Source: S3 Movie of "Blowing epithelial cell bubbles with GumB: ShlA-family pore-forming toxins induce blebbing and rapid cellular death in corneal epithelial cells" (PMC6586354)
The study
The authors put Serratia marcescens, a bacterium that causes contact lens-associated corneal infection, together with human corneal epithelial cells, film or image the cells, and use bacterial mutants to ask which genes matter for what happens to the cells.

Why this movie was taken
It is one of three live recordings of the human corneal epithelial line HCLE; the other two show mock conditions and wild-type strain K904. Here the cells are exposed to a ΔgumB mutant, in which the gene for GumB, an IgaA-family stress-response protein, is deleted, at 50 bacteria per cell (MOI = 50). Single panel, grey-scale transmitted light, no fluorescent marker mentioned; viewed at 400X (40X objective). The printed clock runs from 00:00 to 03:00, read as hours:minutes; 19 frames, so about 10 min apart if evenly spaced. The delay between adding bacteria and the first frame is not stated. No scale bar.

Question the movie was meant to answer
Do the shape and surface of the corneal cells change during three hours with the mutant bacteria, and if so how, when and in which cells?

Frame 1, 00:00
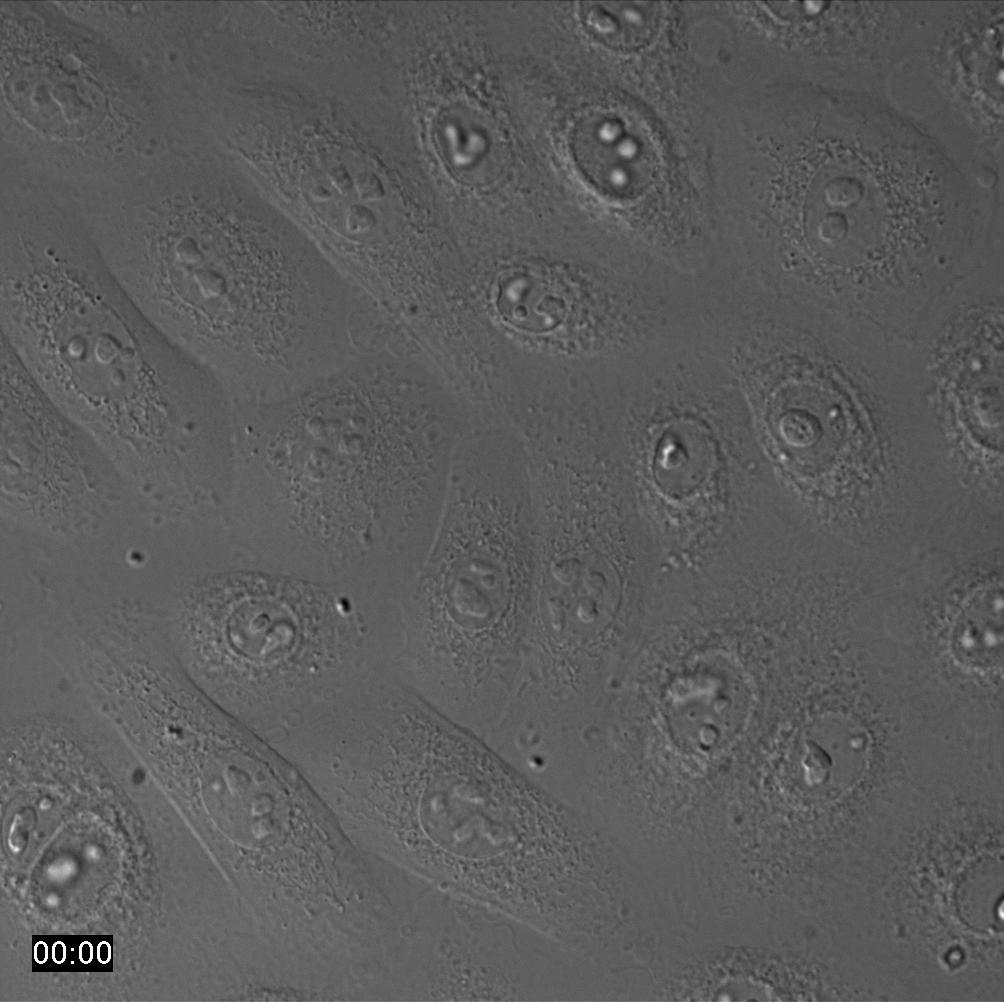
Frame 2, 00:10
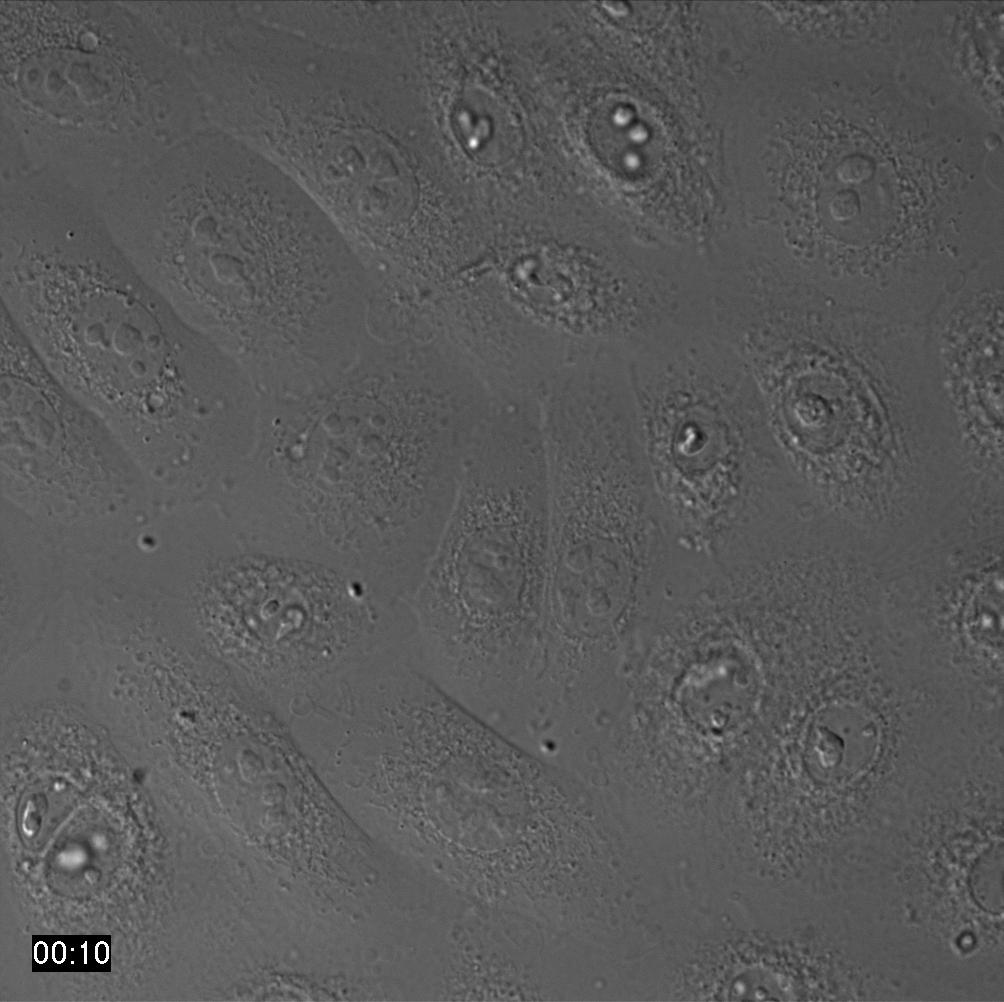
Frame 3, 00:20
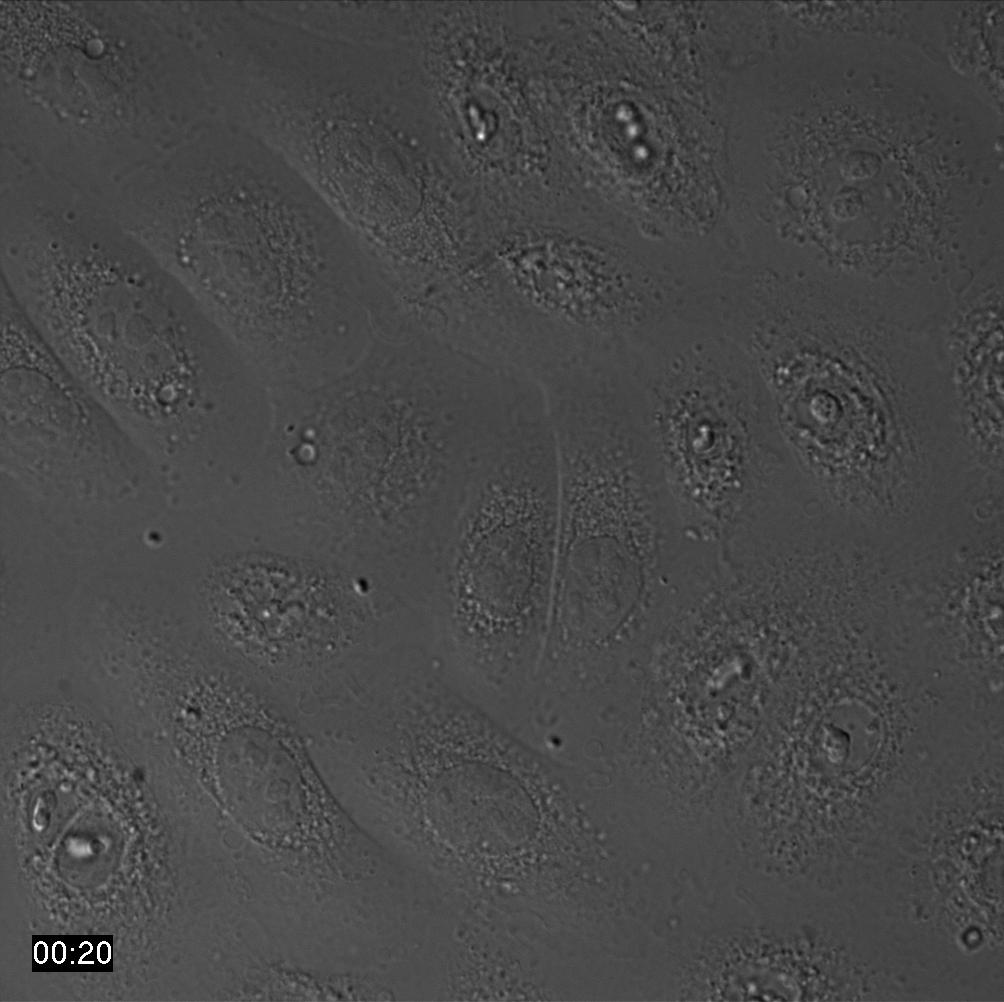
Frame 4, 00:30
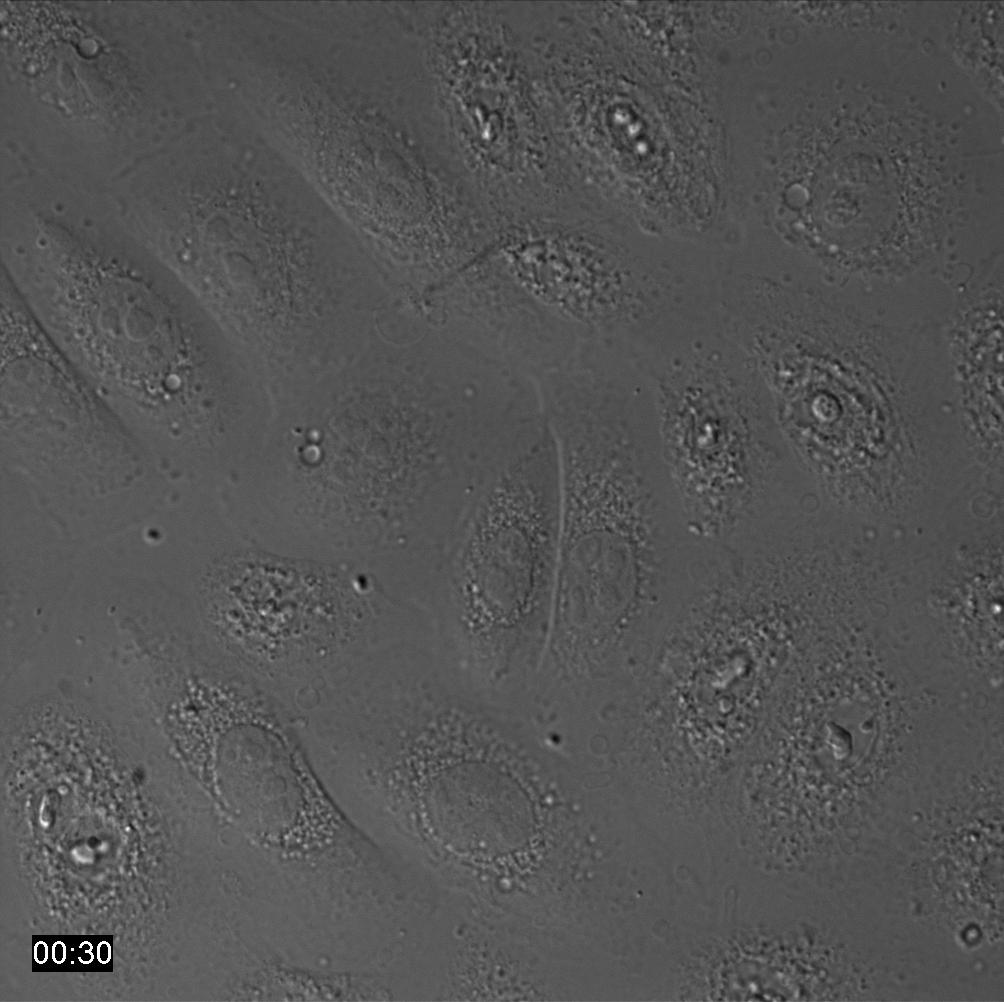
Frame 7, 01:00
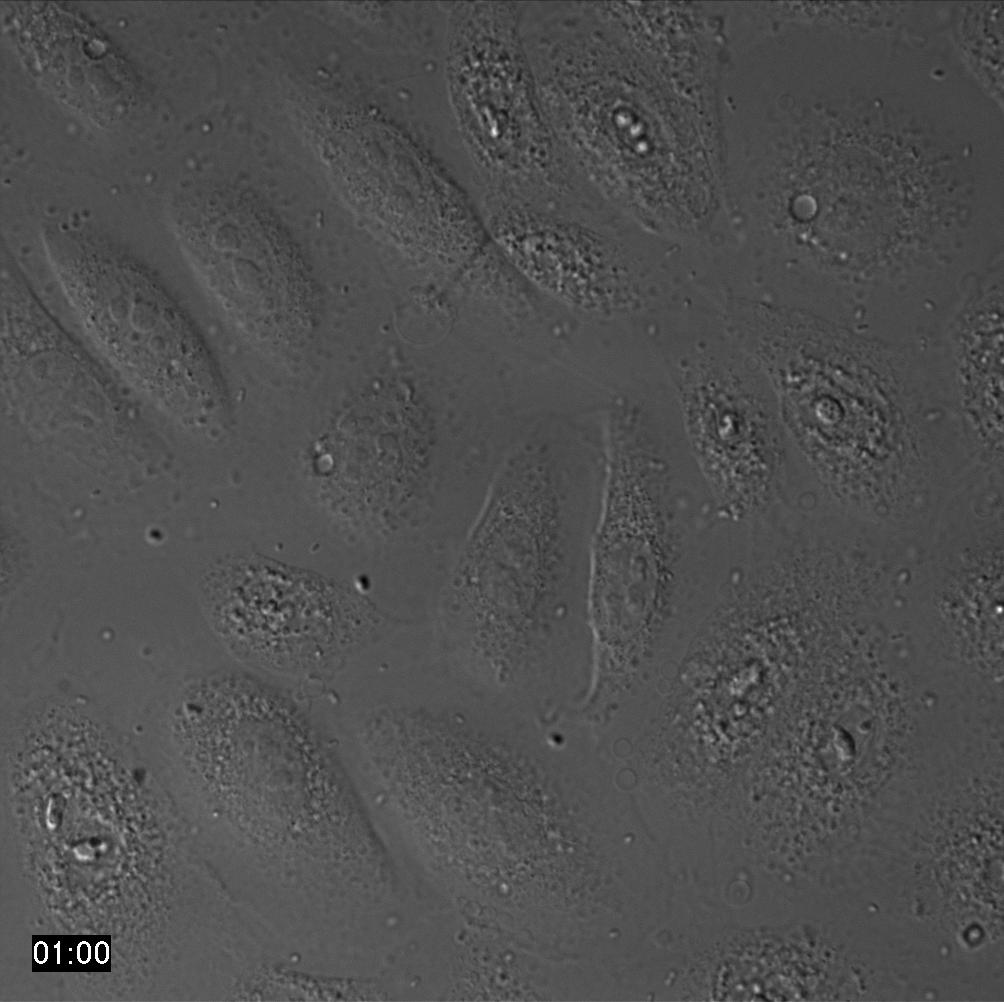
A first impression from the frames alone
A pre-existing compact cell class arrests within an hour, before many bacteria are visible, while neighbouring flat cells live on. Seen: the cells that later freeze can already be picked out at 00:00 by sharp nuclear relief and prominent nucleoli. Their granules coarsen from 00:10, the nucleolar span shortens in the largest one, and the granule pattern is nearly fixed from about 00:40. Flat cells touching them keep moving for three hours. Known: dead or permeabilised cells often show sharp nuclei and coarse, static granules in transmitted light. Inference: either these cells were already injured before the clock started, or a subpopulation (for example differentiated or cell-cycle-specific) is hypersensitive to something soluble that does not require GumB. The absence of such a group from the mock field makes this relevant to whether the mutant is really harmless.

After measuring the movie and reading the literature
Many cells die early despite "harmless" mutant
In one filmed field of corneal cells given a toxin-deficient Serratia mutant, 16 of 26 tracked cells stop all internal motion within about 40 minutes without obvious blebs; most already look unusual in the first frame, so injury before filming is the likeliest, though untested, cause.

What cannot be tested comes first. No frame precedes infection, no dye marks dead cells, no second ΔgumB field exists and the delay before 00:00 is unstated. The cause is therefore open, and death is inferred.

The first reader's observation holds. In this one field 16 of 26 tracked cells, a majority rather than a minor group, stop all internal movement: successive frames match at 0.70-0.94 by 00:30-00:40 and mostly 0.8-0.99 afterwards. Ten flat neighbours stay at 0.12-0.66 for three hours. Two edge cells lose their stillness late, and early drift and focus change blur the exact onset. Nucleoli in the largest cell close from 45.3 to 35.6 px in 40 minutes, and another nucleus falls to about a quarter of its area by eye. Arrest is a fair sign of death: 12 of 12 sampled wild-type-exposed cells arrest and 9 of 9 active mock cells do not.

Fate is visible at the start. Bright nucleoli found in frame 1, without using fate, mark 15 cells, of which 14 arrest; two arresting cells are missed. Yet this is not a general marker. Four mock cells flagged the same way live on, and 5 of 9 active mock cells are as granular. The "hypersensitive class" is thus not supported outside this field.

Bacteria in focus do not exceed the mock background until after the change, although unsettled bacteria would be missed. The cells do not show the blebs of wild-type killing, and their nuclei shrink where the wild-type-killed cells viewed closely keep clear ones. Since filtered ShlA gives fewer blebs, a trace of ShlA is unlikely but not excluded.

The paper says the mutant does not kill, shows calcein-bright cells and only a few percent cytotoxicity in bulk. It never discusses this movie's dying cells in the passages found. A 16-of-26 arrest conflicts with those data, so the field is probably unrepresentative. I favour injury before or at the start of filming (about 55%). Arrested cells crowd the right half, 13 of 16 against 2 of 11 active cells, though this was noticed afterwards. Evidence that flat cells were stressed and recovered is mixed, 4 of 8, and the lone mock field shows no such injury.

Of the reader's two alternatives, prior injury is better supported; a soluble GumB-independent killer of a special class is weakened, not refuted. The practical point is narrow: S3 Movie, as one field, should not by itself be used to show the mutant harmless or harmful.

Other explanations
(a) Soluble, GumB-independent bacterial product acting on sensitive cells: about 12%. For: mock lacks the pattern; early onset does not need settled bacteria; start delay unknown. Against: bacteria were washed in PBS; little killing in S4 Fig at MOI 200; cells already abnormal at 00:00.
(b) Residual ShlA: about 8%. For: shlA transcript much reduced, not zero (Fig 5C); filtered ShlA supernatant gives compact cells with fewer blebs, 31-33%, than bacteria (Fig 3B), so lack of blebs does not fully exclude it. Against: the wild-type-killed cells viewed closely bleb and keep clear nuclei; bulk viability is intact.
(c) Intrinsic compact or differentiated class fragile to filming or handling: about 18%. For: appearance predicts fate in 14 of 15 here. Against: 4 of 4 bright-nucleolus living mock cells survive filming; no marker; 60% of the field.
(d) Focus or fixed-pattern artefact without arrest: under 5%. Against: neighbours in the same frames keep moving and the nucleolar span shrinks.
Remainder: unspecified, including mixed causes.

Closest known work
Nearest: PMC6586354 (source; opened in passages and figures). Same cells, mutant and MOI. Differs: it reports no killing; left as new is that its own S3 Movie shows 16 of 26 tracked cells arresting early without obvious blebs.
PMC7098141 (opened in passages): same group, HCLE cells, secretomes; gumB mutant poorly induces autophagy; some secretomes were diluted for excessive cytotoxicity. No early-arresting subgroup in the passages read.
PMC2800117 (opened in passages): secreted Serratia phospholipase PhlA kills HeLa and 5637 cells when phospholipid is present; possible ShlA-independent soluble factor, different cells.
PMC10390482 (search abstract only): nuclear shrinkage through iPLA2-beta in caspase-independent death; similar nuclear sign, different system.
PMC10329692 (search abstract only): ethanol-stressed neuronal cells can recover from nuclear condensation and blebbing; different cells and insult.
PMC11567556 (search abstract only): phototoxic damage in live imaging of organoids; known kind of cause, not tested here.

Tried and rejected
Texture and bright nucleoli as a general marker: rejected, since mock cells with the same values live on. Whole-field persistence map: 47% of textured blocks above 0.75 in ΔgumB, 23% mock, only 20% wild type, where dead cells are diluted by bacteria, so the map failed its positive control and per-cell tracking replaced it. In wild type the bright-spot search also flags non-cell objects and few cells, so it is uninformative there. Transient stress in all flat cells: not upheld, 4 of 8. Debris tracking for drift: one tracker lost its target. Literature searches for nuclear collapse, organelle arrest and corneal subpopulation sensitivity gave no matching HCLE report.

